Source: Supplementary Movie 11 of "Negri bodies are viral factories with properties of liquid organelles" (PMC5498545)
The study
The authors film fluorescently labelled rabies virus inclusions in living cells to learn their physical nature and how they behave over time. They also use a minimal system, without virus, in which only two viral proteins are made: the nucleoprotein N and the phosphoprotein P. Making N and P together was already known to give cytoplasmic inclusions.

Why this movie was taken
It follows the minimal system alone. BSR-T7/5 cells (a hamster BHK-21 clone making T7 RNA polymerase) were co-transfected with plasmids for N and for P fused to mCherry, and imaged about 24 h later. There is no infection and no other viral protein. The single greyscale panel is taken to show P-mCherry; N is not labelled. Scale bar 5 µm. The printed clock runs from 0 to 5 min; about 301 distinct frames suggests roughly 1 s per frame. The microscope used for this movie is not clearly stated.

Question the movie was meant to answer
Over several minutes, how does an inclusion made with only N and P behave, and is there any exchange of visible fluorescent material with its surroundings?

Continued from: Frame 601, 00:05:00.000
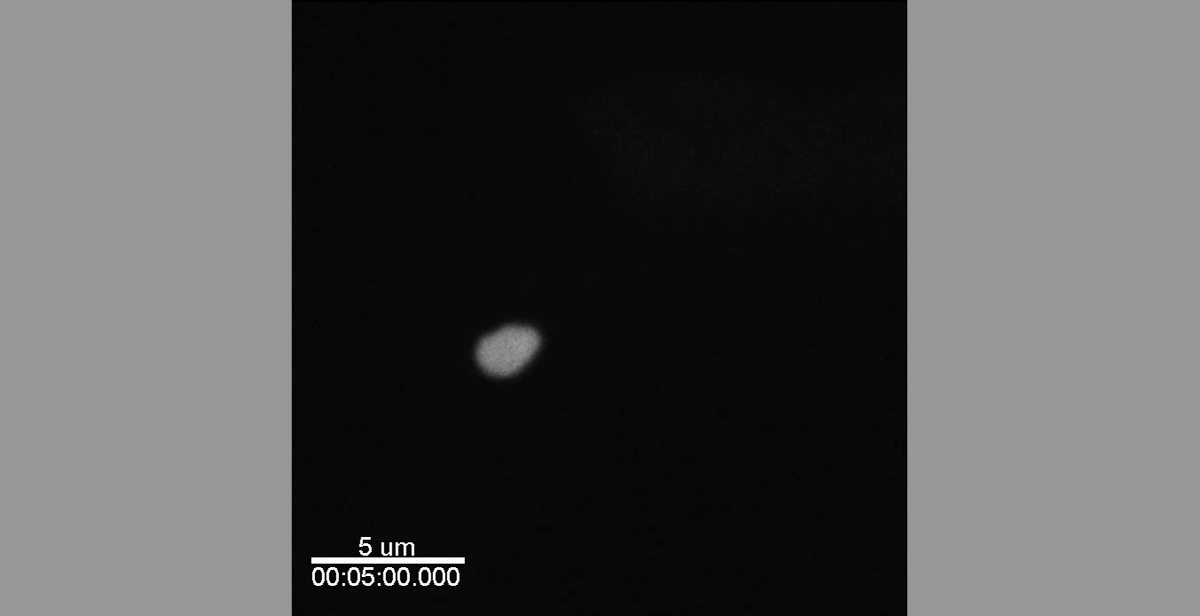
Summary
N and P-mCherry, made without virus, hold together one dense inclusion about 1.9 µm across, with P-mCherry evenly concentrated inside and only a few percent of that signal outside. The dilute signal outlines the cell: a brighter compartment, perhaps the nucleus, and a cytoplasmic process about 2.5–3 µm wide, with the inclusion at its mouth. N–P contacts, probably including cellular RNA bound by N, could maintain it without a membrane. Over five minutes the inclusion moves in reversing bursts and pauses, with one step of 0.7 µm in a second, and ends about 3.7 µm from its start, inside the process. Unseen neighbours also seem to deform it, and it recovers repeatedly: a flat face at 37 s is smooth by 43 s, a nub at 154 s is gone by 158 s, and a near-triangle at 4:28 is nearly circular by 4:34. Three squeezes follow each other from 3:04: a capsule at 3:09, a second narrowing at 3:23 that is round by 3:26, and a bean shape at 3:34–3:36 that is nearly round by 3:42. Dimming at 1:15–1:33 and during much of 3:07–3:43 reverses fully, so focus shifts explain it better than protein loss. From 4:42 the inclusion stays oval as it enters the process, with recovery unseen.

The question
The movie answers partly. The inclusion's behaviour is clear: it persists, travels, deforms and usually rounds up within 3–9 s. This favours a viscous liquid, but elastic recoil, rotation and out-of-plane shape are not excluded. No P-containing body visibly fuses with, buds from or leaves the inclusion; the nub at 2:34 and the blurred tapers at 2:56 and 3:39 are taken back. Farther than about 1 µm from its surface, a released speck with even 5% of its brightness should have been seen, and none was found in the cell; the specks noted at 1:59 and in the distance lie outside the cell's outline. In infected cells, by contrast, Negri bodies are reported to eject viral RNPs that travel along microtubules [PMC9767369], so N and P alone do not visibly reproduce this in this one inclusion. The in-focus P-mCherry signal is as high at the end as at the start, so there is no net loss. Molecular exchange is untested here, because equal entry and exit leave brightness unchanged. In similar N–P inclusions elsewhere, P-mCherry recovered after photobleaching whereas GFP-tagged N did not [PMC9767369].

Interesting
First, the inclusion is often flattened during stalls on the side facing the bright compartment, and about three quarters of its strong elongations lie roughly along the process. The nucleus, the process walls, cytoskeleton or organelles may cage and mould it. I am moderately confident of contact, but not of its identity. Label membrane, nucleus, actin, microtubules and ER, then depolymerise each filament system.

Second, rounding in 3–9 s at 2 µm suggests a viscosity-to-surface-tension ratio of roughly 2–5 s/µm, if tension drives it. Confidence is low, since slowly withdrawing neighbours make this an upper limit. If N–RNA is poorly mobile, as the photobleaching suggests, the material may also have some elasticity. Measure fusion relaxation against droplet size, and use micropipette aspiration to separate liquid from gel.

Third, the inclusion stays elongated from 4:42 to 5:00, a hold matched only by the repeated squeezing at 3:04–3:25. Continued squeezing in the narrow process is likeliest; local stiffening or adhesion to a membrane is possible. Confidence is low. Film longer in 3D with a membrane marker, and compare P and N mobility by photobleaching part of deformed and round inclusions.

